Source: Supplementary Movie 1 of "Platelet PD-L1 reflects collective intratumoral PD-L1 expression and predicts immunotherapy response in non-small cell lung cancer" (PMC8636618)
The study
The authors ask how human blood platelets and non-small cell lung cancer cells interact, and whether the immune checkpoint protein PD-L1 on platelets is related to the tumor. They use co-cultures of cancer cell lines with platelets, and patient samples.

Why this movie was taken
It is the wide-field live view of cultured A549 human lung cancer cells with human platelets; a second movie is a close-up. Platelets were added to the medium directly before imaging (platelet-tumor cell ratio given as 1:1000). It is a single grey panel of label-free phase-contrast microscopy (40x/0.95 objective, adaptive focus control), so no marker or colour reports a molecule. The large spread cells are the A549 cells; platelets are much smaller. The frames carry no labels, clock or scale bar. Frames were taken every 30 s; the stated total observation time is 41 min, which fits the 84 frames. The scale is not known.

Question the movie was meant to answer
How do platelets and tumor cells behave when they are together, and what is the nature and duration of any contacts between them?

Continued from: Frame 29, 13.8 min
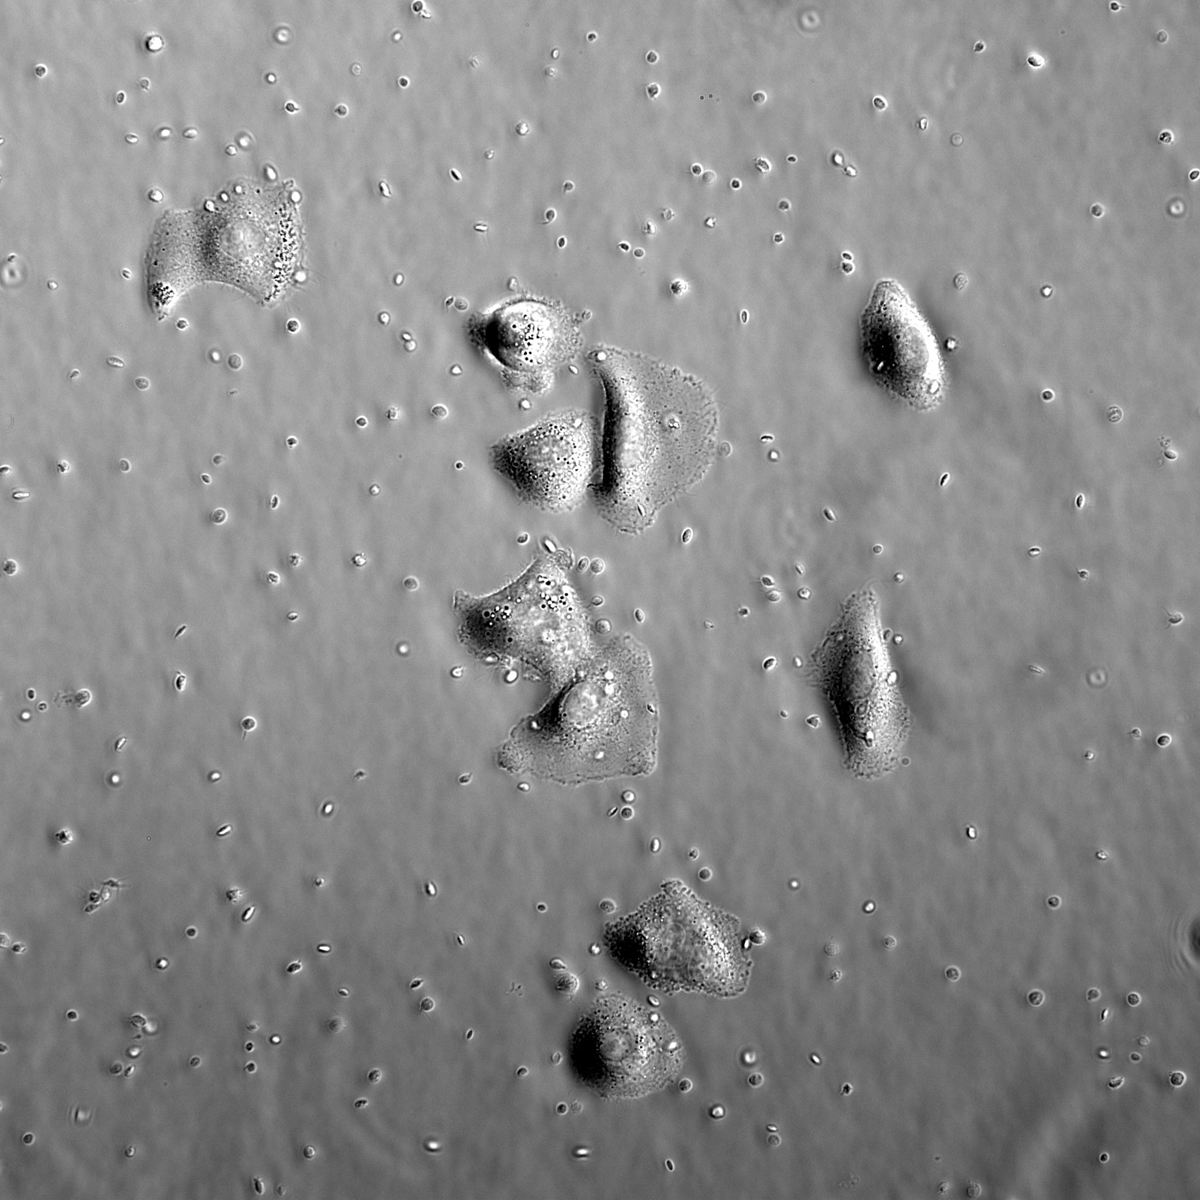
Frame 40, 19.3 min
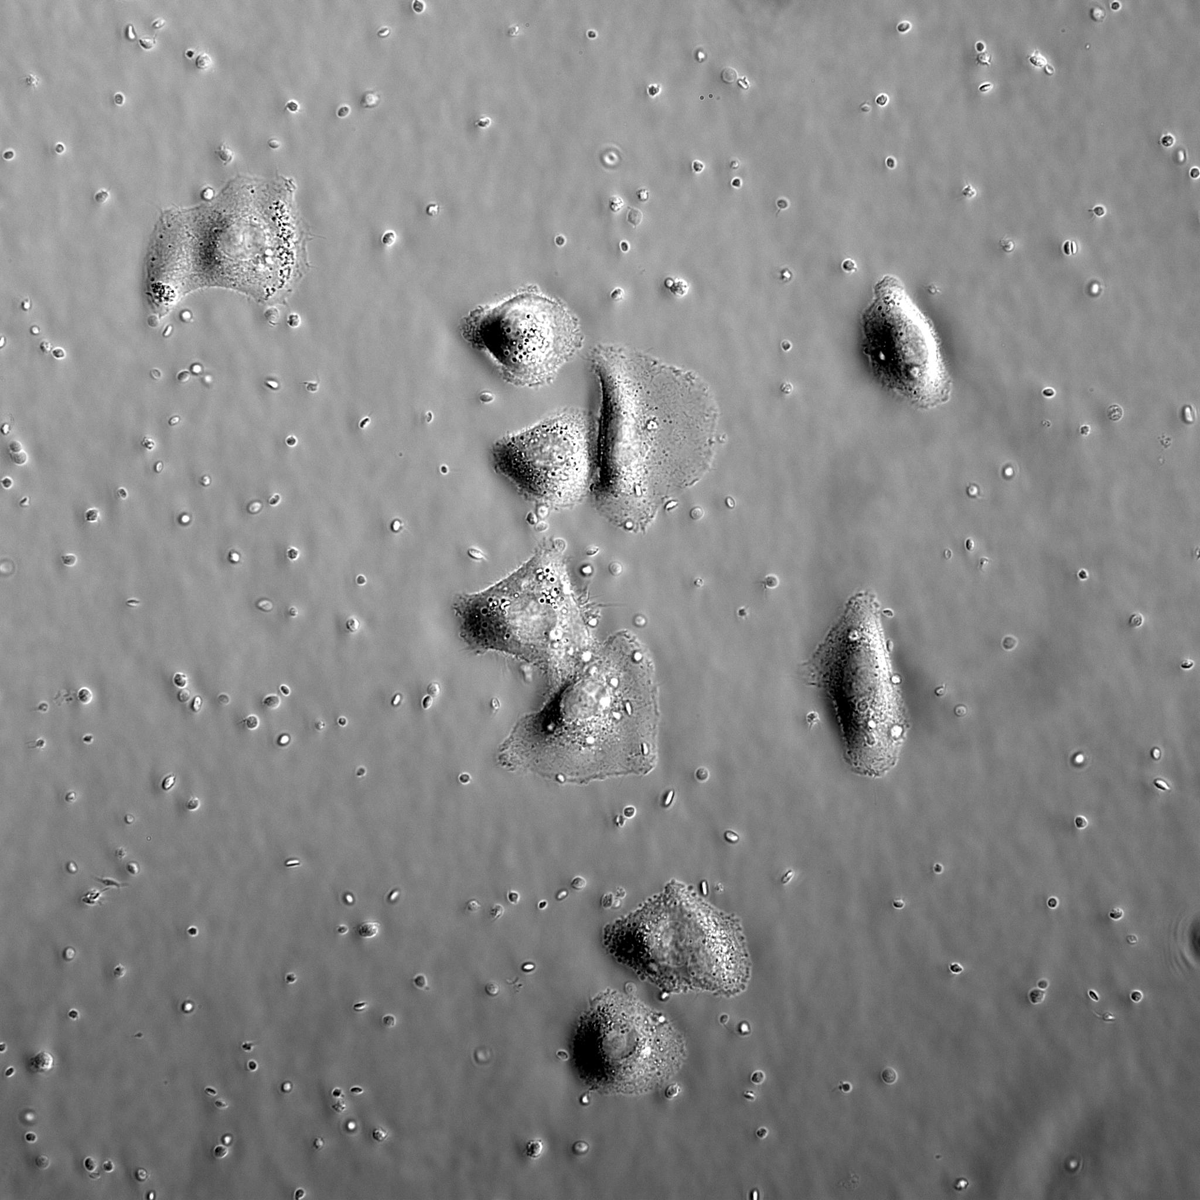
The platelets now show two kinds of contact with the A549 cells: most still exchange, but a minority stay and are drawn towards the cell centre. Several bright bodies lie where the branched cell meets its lower partner around 14.8 min, and most of those on the branched cell change arrangement or leave. On the partner itself, about five remain beside the nucleus, and a new rod settles on its right lamella from about 17.8 min. The spindle and upper right cells keep their earlier bodies. The left crescent holds a pair beside its nucleus by 16.3 min and another on its thick body from 17.8 min, and the lowest cell holds one by 16.3 min. The central crescent's body has travelled about four platelet lengths inward since 11.4 min, again compatible with retrograde actin flow. The group at the branched cell's upper right flank lasts until about 18.3 min, then largely disperses, favouring weak tethering or drift there.

The branched cell's right flank withdraws further, leaving long retraction fibres by 18.3 min as contraction outpaces adhesion release. The rounded cell's right and lower lobes merge into a continuous lamella while its left knob persists, so the polarity I suggested earlier was not sustained.

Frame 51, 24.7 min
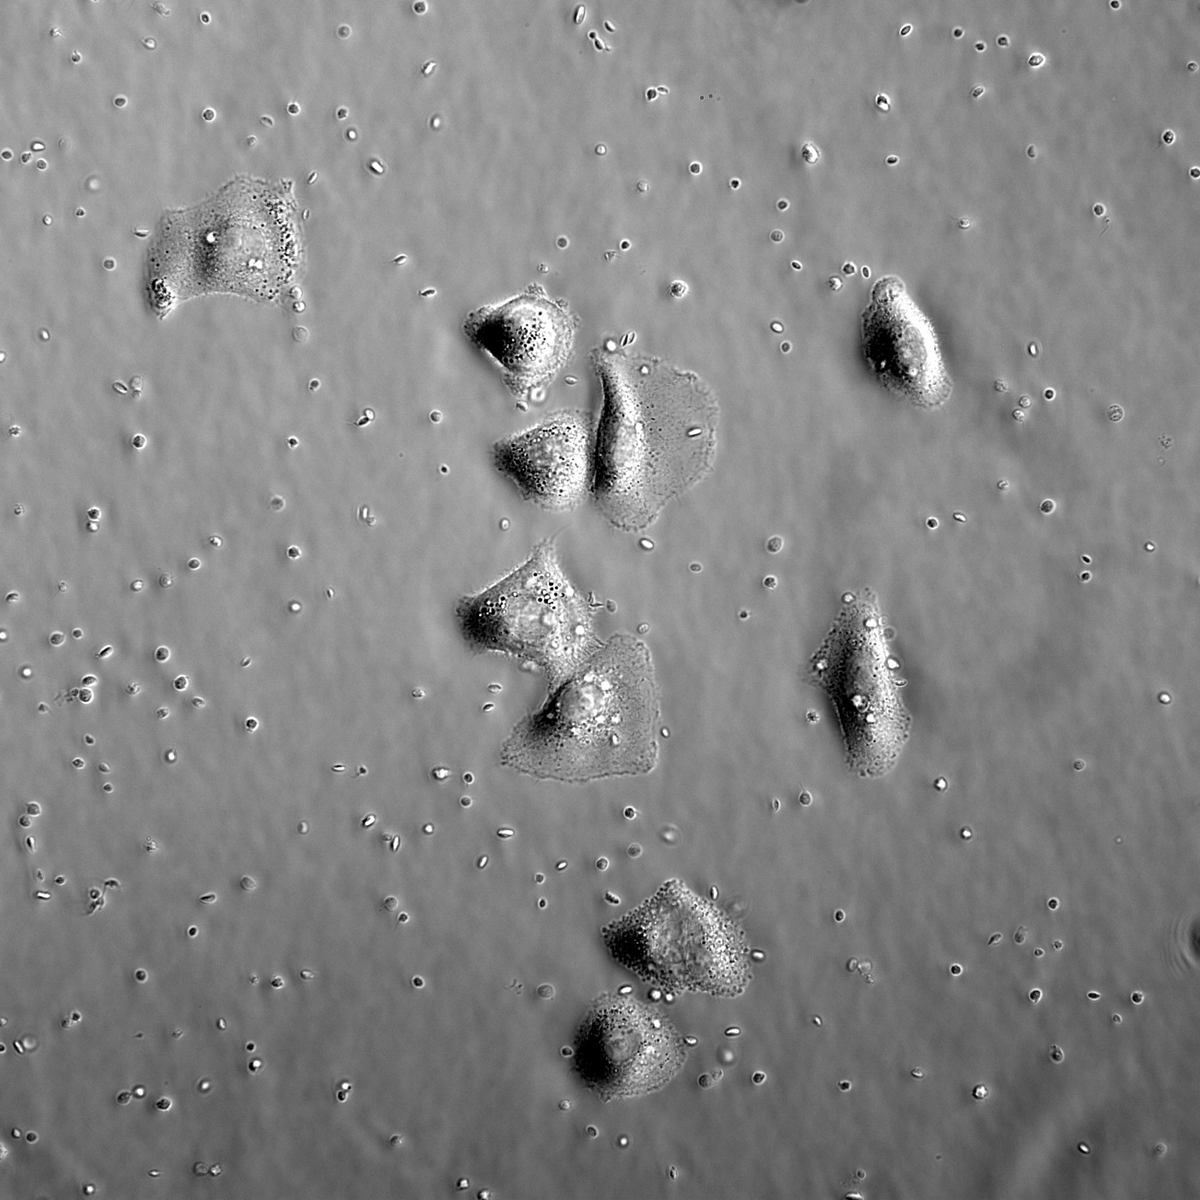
The A549 cells keep a small, slowly growing set of platelets while most others pass. On the branched cell's lower partner, the rod that landed on the right lamella at about 17.8 min is carried inward by roughly three platelet lengths, tumbling as it goes, towards the bodies already beside the nucleus. That fits a platelet coupled to the cell's retrograde flow rather than one rolling freely. Holding can end: the rod kept on the central crescent's lower lamella for about 11 min is gone by 23.7 min. On the left crescent, the bright body beside the thick cell body and the pair beside the nucleus both persist. The spindle cell's long-held body also stays, and several more gather along its flanks and upper surface in the last minute or so, too recent to call adhesion. Bodies over the branched cell near the junction thin out, so retention there is looser. On bare substrate about forty-five bodies hold their places, against roughly thirty-five in the previous interval; a few look irregular or spiky, which may mean early shape change.

The rounded cell's continuous lamella was short-lived: its lower margin advances by 20.3 min, then narrows into a point as small ruffled knobs form on its upper rim. The branched cell's upper tip tapers and its right flank smooths, probably through continued contraction. Neither change follows platelet arrival clearly.

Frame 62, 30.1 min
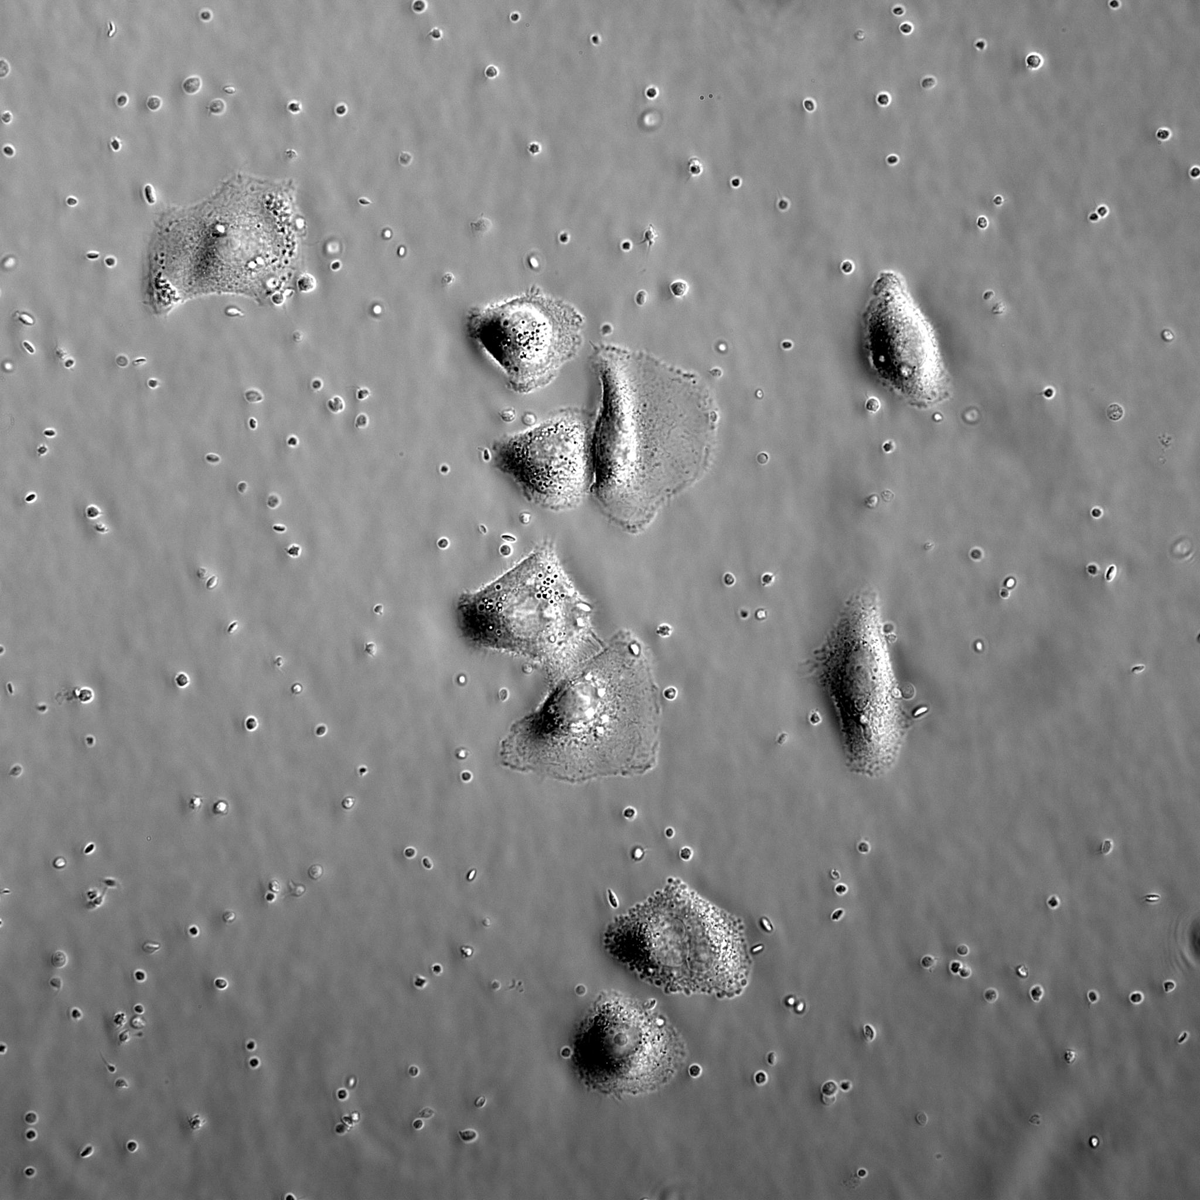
The A549 cells lose most of their recent platelet visitors but keep the older ones. The group that had just gathered on the spindle cell is mostly gone by 25.7 min, which argues against firm bonding, though convection could help carry loose platelets away. The cell nevertheless retains its long-held body and another on its right flank. The central crescent's lamella likewise receives a few bodies until about 26.7 min, then clears. On the branched cell's lower partner, by contrast, the rod that crossed the lamella reaches the perinuclear region, where about half a dozen round bodies now cluster. They could be platelets held at the surface or already taken up; phase contrast cannot separate these. The left crescent keeps its pair beside the nucleus and the body on its thick part, with only small shifts. On bare dish about fifty bodies keep their places, so substrate adhesion is also becoming more common.

The rounded cell spreads again: its lower point and upper knobs give way to ruffled right-hand lobes by 27.7 min, then a smoother lamella, probably as actin assembly outpaces contraction. The spindle cell's left lobe withdraws to fine retraction fibres. Since the rounded cell was cycling before the platelets settled, neither change needs a platelet signal.

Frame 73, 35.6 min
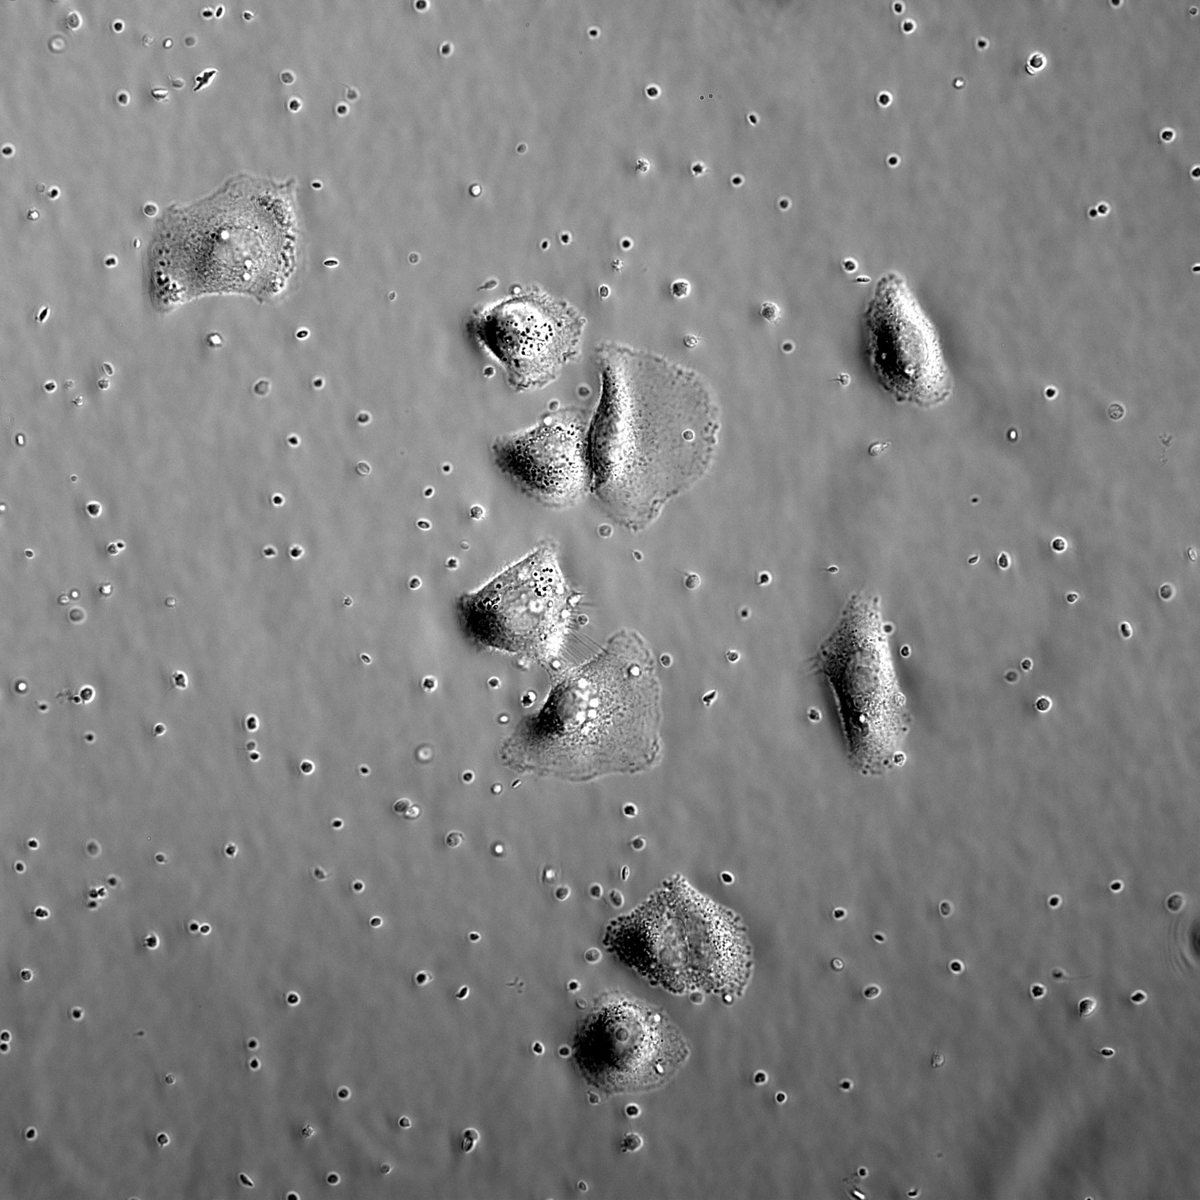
The platelets keep sampling some A549 surfaces briefly while other cells go on holding theirs. On the central crescent's lamella, bodies appear by 31.1 min, two lie at its lower margin around 32.1 to 32.6 min, and these are gone a minute later; new visitors follow near the outer edge. The branched cell's lower partner keeps its perinuclear cluster, which draws closer together around the nucleus. The left crescent, the spindle cell, the upper right cell and the lowest cell also keep the bodies they gained earlier. Such long retention of platelet-sized bodies that had arrived from outside favours bound or engulfed platelets over vacuoles. On bare dish about fifty-five bodies stay in place. A few carry fine projections, suggesting filopodia and limited activation, possibly triggered by the substrate.

The branched cell strongly retracts its right flank, mainly from about 32 min. Long retraction fibres now span toward its lower partner, as expected if actomyosin contraction hauls in the body faster than old adhesions release. Platelets lie among the fibres but change place, so any capture is loose.

The rounded cell's smooth lamella becomes ruffled and irregular again.

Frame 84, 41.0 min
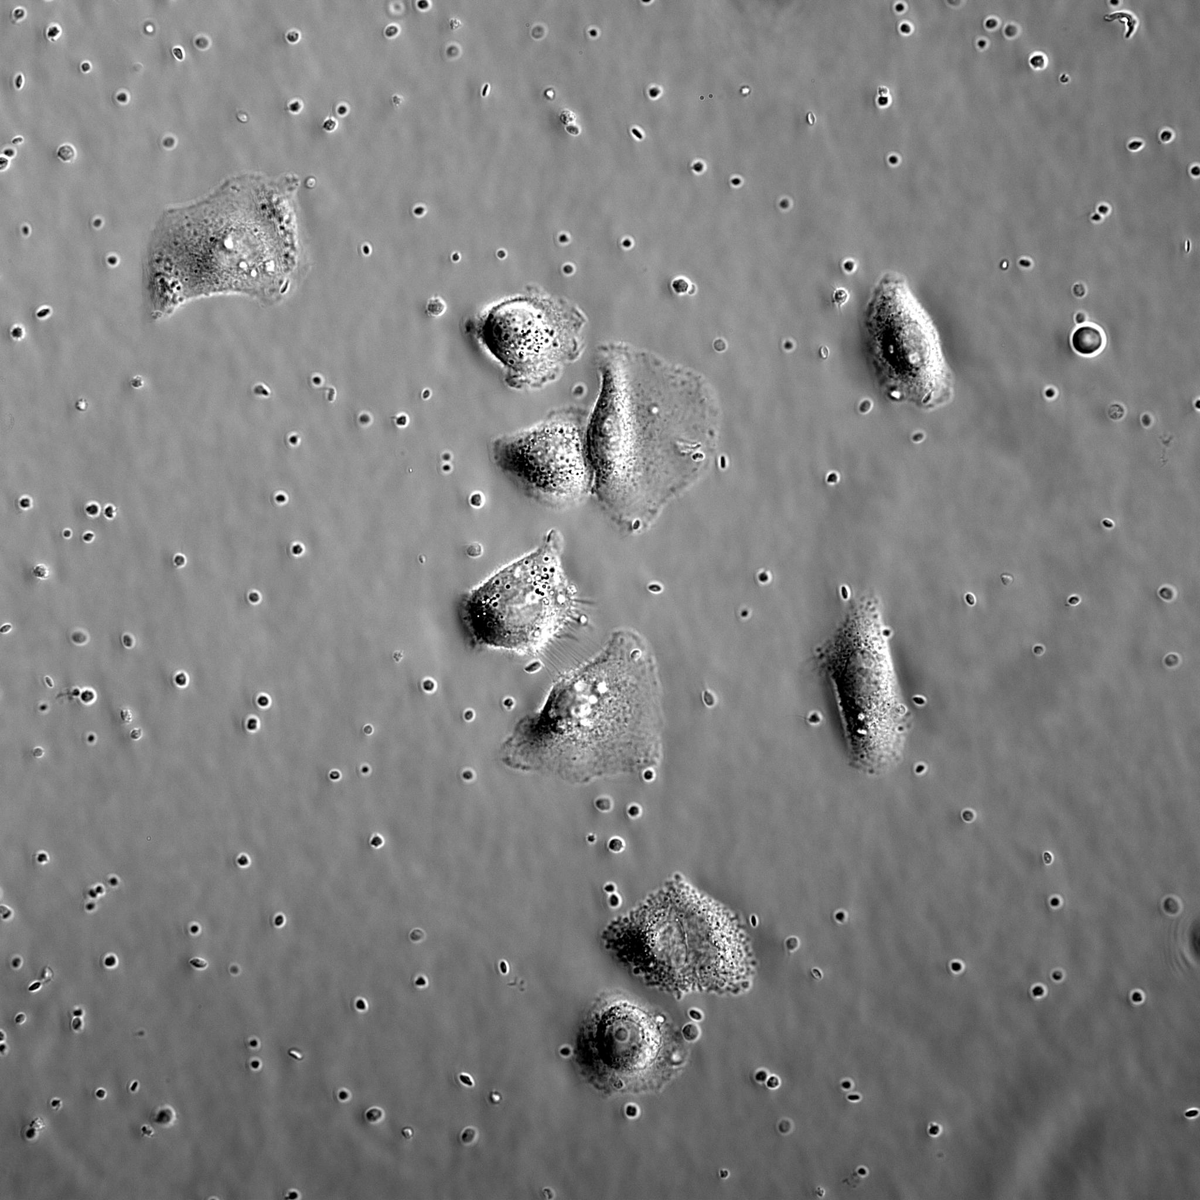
The platelets end the movie in two states: many still touch the A549 cells briefly and leave, while a minority have stayed for tens of minutes. Two bodies on the central crescent's lamella at 36.6 min are gone by 37.5 min. An irregular body with fine projections lies on the crescent at 41.0 min, possibly an activated platelet or small clump, but it is too recent to call adherent. The branched cell's lower partner still carries about half a dozen bodies packed around its nucleus. The upper right cell still holds both bodies it gained by 2.0 min, the spindle cell the one it gained at 3.0 min, and the left crescent and lowest cell keep theirs. A larger round body, perhaps a detached cell or a droplet, drifts in over bare dish after 39 min, showing that flow can still move loose objects. Platelets anchored to the substrate mostly stay put.

The branched cell rounds off its lower right corner, leaving a fan of retraction fibres toward its partner, while its upper tip extends a small knob. The rounded cell keeps remodelling its right-hand lobes. Both continue earlier protrusion–retraction cycling, with no clear link to platelet contact. Mixed contact, mostly reversible but sometimes lasting, is therefore this view's main finding; PD-L1 transfer cannot be judged without a marker.

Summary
A549 cells crawl by pushing out actin-rich lamellae, gripping the dish through adhesions and contracting their rear; that machinery is known from other work. Platelets reach them mainly by sedimentation. At 0 min almost none had landed; by 3.5 min over a hundred lay across dish and cells alike, without clear enrichment at the tumor cells. Most contacts then formed and broke repeatedly until 41 min. Groups gathered beside the branched cell (about 11–18 min) and on the spindle cell (about 24–26 min), then dispersed. A minority stayed: at least six of the ten tumor cells held one or more bodies for about 20 min or longer. On the central crescent and the branched cell's lower partner, such bodies moved from the lamella toward the nucleus, probably with retrograde actin flow. Meanwhile, platelets on bare dish became steadier, from about ten holding their places over 4–9 min to about fifty by 30.1 min and sixty at the end, of roughly 200. Few showed projections, so visible activation stayed limited.

The tumor cells barely translocated but kept remodelling. The rounded cell alternately withdrew and respread, the branched cell reversed direction and then retracted onto fibres (about 32–41 min), and the left crescent filled in its concave side. None of this clearly followed platelet arrival.

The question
The movie answers this largely: contacts are of two kinds. Most are reversible, often lasting under a minute or two: bodies on the central crescent's lamella at 2.5 min are gone at 3.0 min, and those at 36.6 min are gone by 37.5 min. Others last. The upper right cell holds two bodies from 1.5 and 2.0 min to the end, the spindle cell one from 3.0 min, and the left crescent and lowest cell theirs from about 16–18 min. A rod on the central crescent stays about 11 min, then goes. These bodies arrive abruptly and are platelet-sized, and several tumble, so vacuoles are unlikely. In the close-up movie, many of those on the lower partner are marked as tracked platelets. Thirty-second sampling and identical-looking platelets leave exact durations uncertain, because replacement can mimic persistence and drift can mimic detachment. No continuous platelet coat forms by 41.0 min. The movie cannot show receptors, activation signalling or PD-L1 transfer.

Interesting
1. The branched cell's lower partner gathers about half a dozen bodies around its nucleus by 30.1 min and keeps them to 41.0 min. At least two could be followed across its lamella, one landing at 4.4 min and one at 17.8 min. They could be riding on the surface or engulfed; electron microscopy elsewhere indicates that tumor cells touching platelets can engulf parts of them (PMC8006306). Confidence in accumulation is high, in uptake low. Membrane-labelled platelets, confocal stacks and actin inhibitors would decide.

2. The left crescent's deep concavity at 0 min fills steadily, most of it by about 14 min and little after 25 min. Lamella probably advanced between its two arms as rear tension fell. The shape change is clear, the cause uncertain. Actin and myosin reporters, or traction force measurement, could test it.

3. The branched cell and its partner, touching at 0 min, are separated by 41.0 min except for fine threads. Contraction probably outpaced adhesion release, leaving retraction fibres. Confidence is fairly high. Labelled integrin and cadherin, with myosin inhibition, would distinguish substrate fibres from cell–cell tethers.

